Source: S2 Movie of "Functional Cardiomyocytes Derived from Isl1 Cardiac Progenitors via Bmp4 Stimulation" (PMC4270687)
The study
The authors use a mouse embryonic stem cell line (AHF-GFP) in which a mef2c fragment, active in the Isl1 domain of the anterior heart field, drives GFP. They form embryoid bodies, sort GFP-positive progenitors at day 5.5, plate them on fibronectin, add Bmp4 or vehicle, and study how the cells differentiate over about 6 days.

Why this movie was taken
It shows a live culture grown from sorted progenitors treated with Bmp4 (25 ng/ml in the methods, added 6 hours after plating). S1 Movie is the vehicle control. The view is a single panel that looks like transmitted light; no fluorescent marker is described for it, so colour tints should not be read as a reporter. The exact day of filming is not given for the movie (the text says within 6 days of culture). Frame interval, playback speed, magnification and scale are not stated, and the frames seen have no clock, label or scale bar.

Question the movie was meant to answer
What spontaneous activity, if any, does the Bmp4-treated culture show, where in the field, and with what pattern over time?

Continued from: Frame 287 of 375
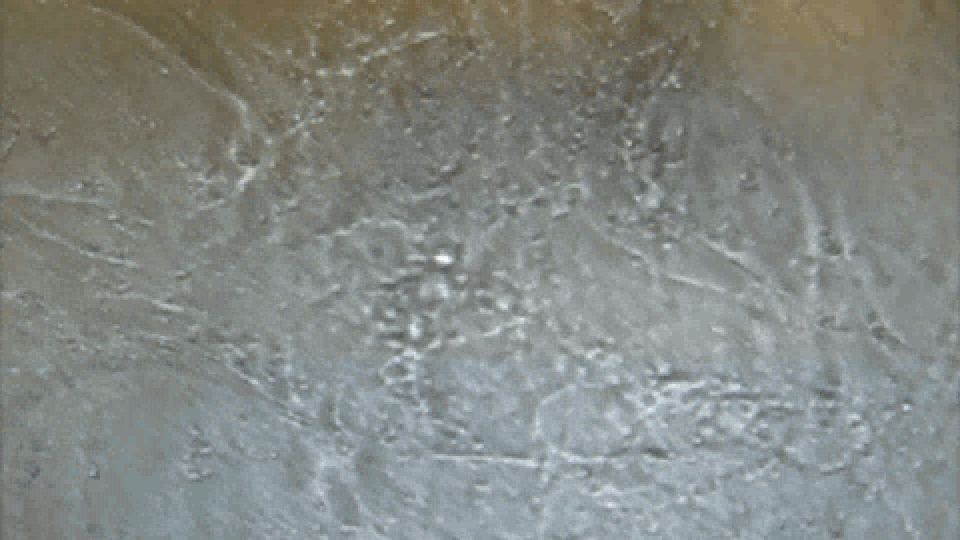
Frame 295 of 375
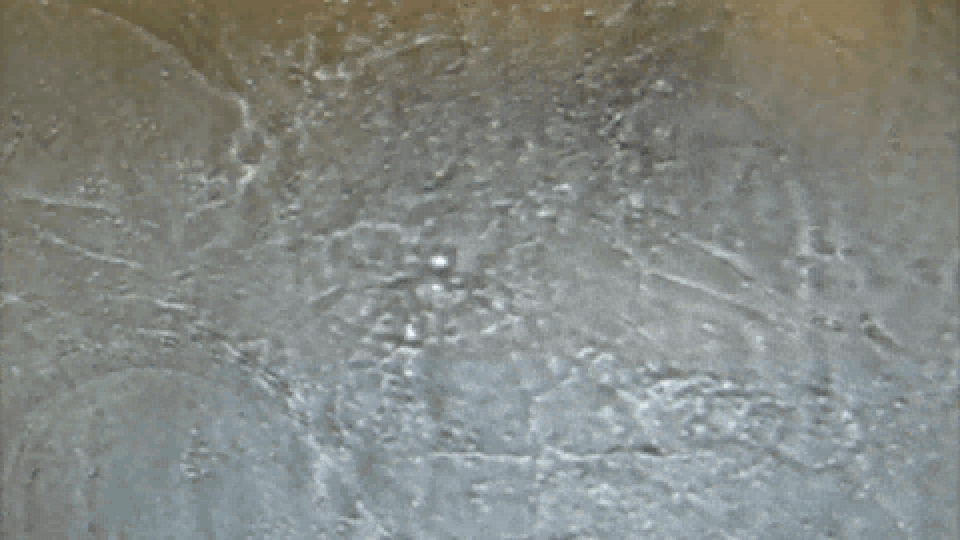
The layer is shortening a fifth time, on the schedule set by the earlier beats, so slow, regular self-activation gains further support. The change begins around frames 291–292 and is well under way, though probably not complete, by frame 295. The cells above and to the right of the central cluster move down toward it, the strands and granular patch on the right move leftward, and the far-left strands and upper-left junction move rightward. The lower strand right of the cluster lengthens into a continuous line, while the straight process below hardly moves. Opposed displacements suit contractile cells drawing attached neighbours inward, and a simple slip of the dish could not produce them. The view also begins to shrink slightly, which exaggerates the inward movement without accounting for its uneven pattern.

Calcium-triggered actomyosin shortening, passed through cell junctions, would explain this, but passive cells may be dragged along. The onset is about 59 frames after the fourth, so the rhythm is regular without being exact, as expected of a biological pacemaker. The cell type responsible remains unproven.

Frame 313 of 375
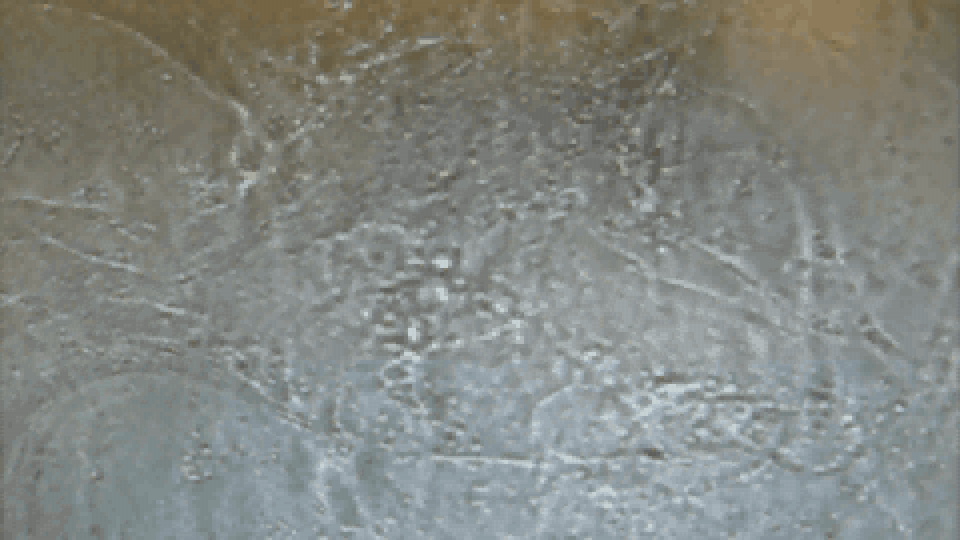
The layer completes its fifth shortening and relaxes, supplying the recoil not yet seen at frame 295. Inward movement deepens to a maximum at frames 297–300 and stays close to it for a few frames, then falls to half by about frames 305–306 and nearly to rest by frame 312. The far-left strands slide back outward, the cells above the cluster move up and away from it, and the lower strand on the right again looks broken rather than continuous. Recoil is thus slower than shortening and spread over some ten frames. This fits contractile force fading as calcium is cleared, with stretched attachments restoring the cells, though calcium is not measured here.

By frame 313 the cluster, process and strand junction at upper left have also moved slightly together, by drift. Five beats have begun 59–64 frames apart, and another would be due near frame 354. The brief peak, occupying a small part of each cycle, looks more like a twitch than a tonic contraction, which favours cardiomyocytes, but phasic smooth muscle also contracts transiently (PMC5854729) and the time scale is unknown.

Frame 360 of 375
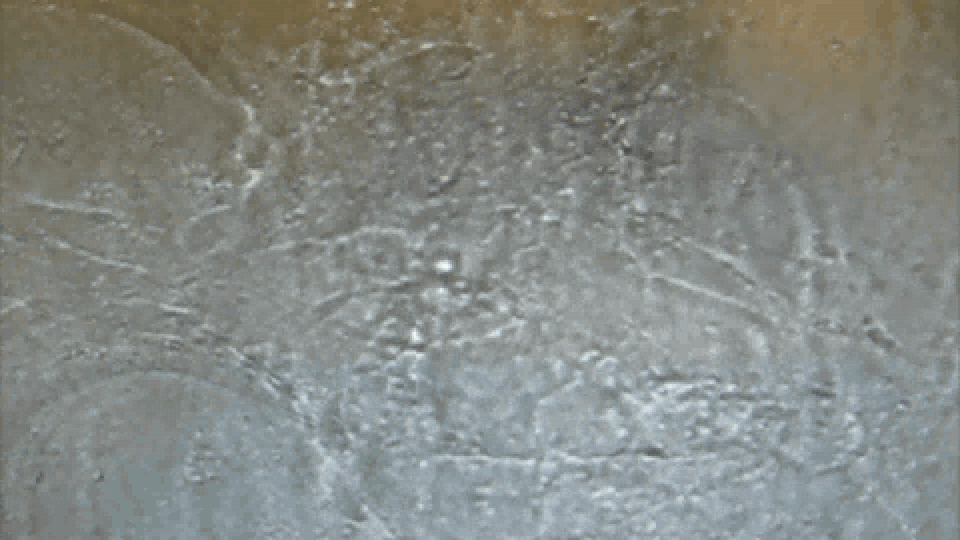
The layer stays quiet until about frame 353 and then shortens a sixth time, beginning near frame 355 as the earlier spacing predicted, so regular self-activation is now well established. By frame 360 the movement is near its maximum. The cells above and to the right of the central cluster shift down toward it, the strands at the far left move in toward the centre, the borders left of the cluster draw into longer, continuous lines, and the lower strand on the right does the same. The ring-like outline under the cluster disappears again, while the straight process below hardly moves. Such uneven inward displacement fits contractile cells pulling attached neighbours, probably through calcium-triggered actomyosin shortening.

Fine texture also changed after the video refreshes at frames 313 and 337 without deforming the tissue, so compression does not produce these events. The left strands and the tissue above the cluster start together, within about a frame. That suggests coordinated activation, probably through gap junctions, although one strong patch dragging passive neighbours would also look simultaneous. The pacing cells and their lineage remain unidentified.

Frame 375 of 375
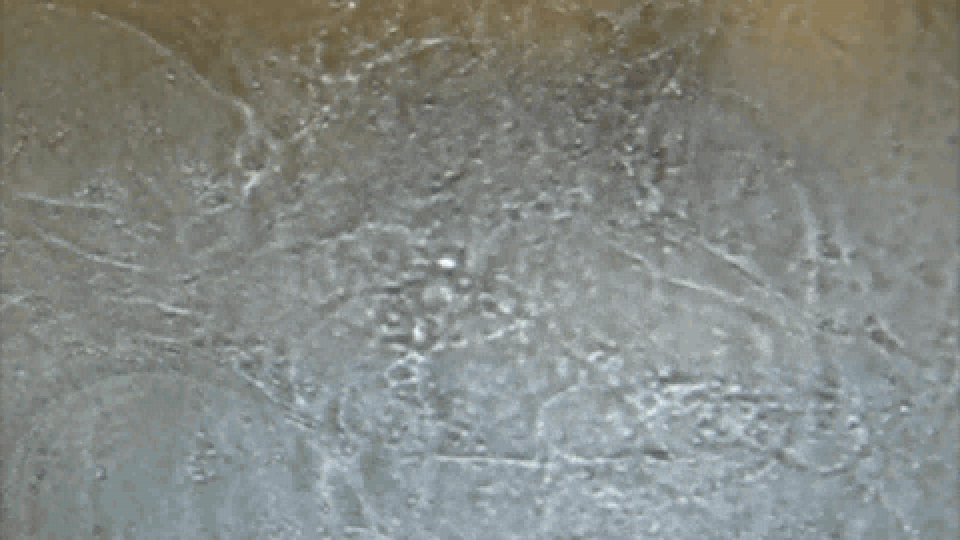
The layer relaxes from its sixth contraction, completing another cycle of shortening and recoil. The deformation peaks at frames 361–362, is half undone by frames 365–366 and is back at rest by about frame 372. The strands at the far left settle outward, the cells above the central cluster move back up, the rounded outlines beside and below the cluster reappear, and the lower strand on the right looks less continuous. The straight process below stays nearly fixed relative to the tissue around it. The return is continuous rather than a sudden release, as expected when contractile force fades, probably as calcium is cleared, and elastic attachments restore the cells.

Six beats beginning 59–64 frames apart, each deforming the same tissue in the same way, show that part of the culture activates itself regularly, with long rests between. That is consistent with cardiomyocytes coupled through gap junctions, but coupling is not measured, passive cells may be dragged along, and phasic smooth muscle is not formally excluded. This movie alone cannot attribute the activity to Bmp4.

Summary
The culture is an attached, connected layer grown from Isl1-domain progenitors, and part of it contracts spontaneously and regularly. Such progenitors can become cardiomyocytes, smooth muscle or endothelium (PMC8656156). Rising calcium would activate actomyosin, and junctions would pass the pull to neighbours, including passive ones; neither calcium nor coupling is measured here.

Six contractions begin near frames 45, 106, 169, 233, 292 and 355. Each time, the cells above and to the right of the central refractile cluster move down toward it, the strands at the far left move in from the opposite side, and strands on the right shift slightly leftward, while the straight process below stays nearly still. Shortening takes about 5–8 frames, the peak lasts a few frames, and most of the recoil takes 10–15. The tissue rests for roughly 40–45 frames between beats. The largest displacement is under 1% of the field's width, and the layer ends nearly as it began, so each pull is small, elastic and reversible.

Separate from this, the whole view drifts, especially over frames 72–104 and 266–287, and enlarges by nearly 5% up to about frame 266 before partly shrinking back. These are movements of the dish or camera, not of the cells.

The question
The Bmp4-treated culture shows regular, spontaneous beating: six contractions 59–64 frames apart, averaging 62, with no extra or missed beat visible. The activity has a consistent place. Tissue is compressed by several per cent in and just above the central cluster, with a smaller compressed patch among the left strands, while tissue farther to the upper right is stretched. The regions start within about a frame of each other, so no clear travelling wave or pacing site can be seen. Video refreshing does not explain the rhythm, because it recurs every 24 frames and the beats fall at different points in that cycle.

The real rate is unknown. If the file plays in real time at 24–30 frames per second, the rate would be about 23–29 beats per minute, below the roughly 43 reported for unmodified mouse stem cell-derived cardiomyocytes in another study (PMC4575154). The movie does not show what Bmp4 does. The vehicle control, S1 Movie, is captioned as beating cardiomyocytes and also shows a local, recoiling contraction about every 62–71 frames, so beating is not unique to Bmp4, and one field of each cannot compare rate, strength or extent.

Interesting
1. The beat is a twitch: shortening is faster than recoil, and the whole event fills about a quarter to a third of the cycle. This favours cardiomyocytes over tonic smooth muscle, although phasic smooth muscle also contracts transiently (PMC5854729). Confidence is moderate. Timed recording with a calcium dye, then staining for cardiac troponin T and smooth muscle myosin, would test it.

2. Two separated patches compress almost together, while tissue at the upper right is stretched. A coupled sheet with two contractile areas, or one strong patch dragging the rest, could do this. Confidence is high that the movement is linked and low that the coupling is electrical. Voltage imaging, gap-junction block and cutting between the patches could separate these.

3. The intervals vary by only a few frames, which suggests an internal pacemaker. In other mouse stem cell-derived cardiomyocytes, blocking the HCN "funny" current slows beating (PMC4575154), and calcium release from the sarcoplasmic reticulum also contributes to automaticity (PMC6042741). Confidence in a pacemaker is moderate to high, and its mechanism is unknown. Blocking HCN channels or ryanodine receptors, or changing temperature, would show which one sets this interval.

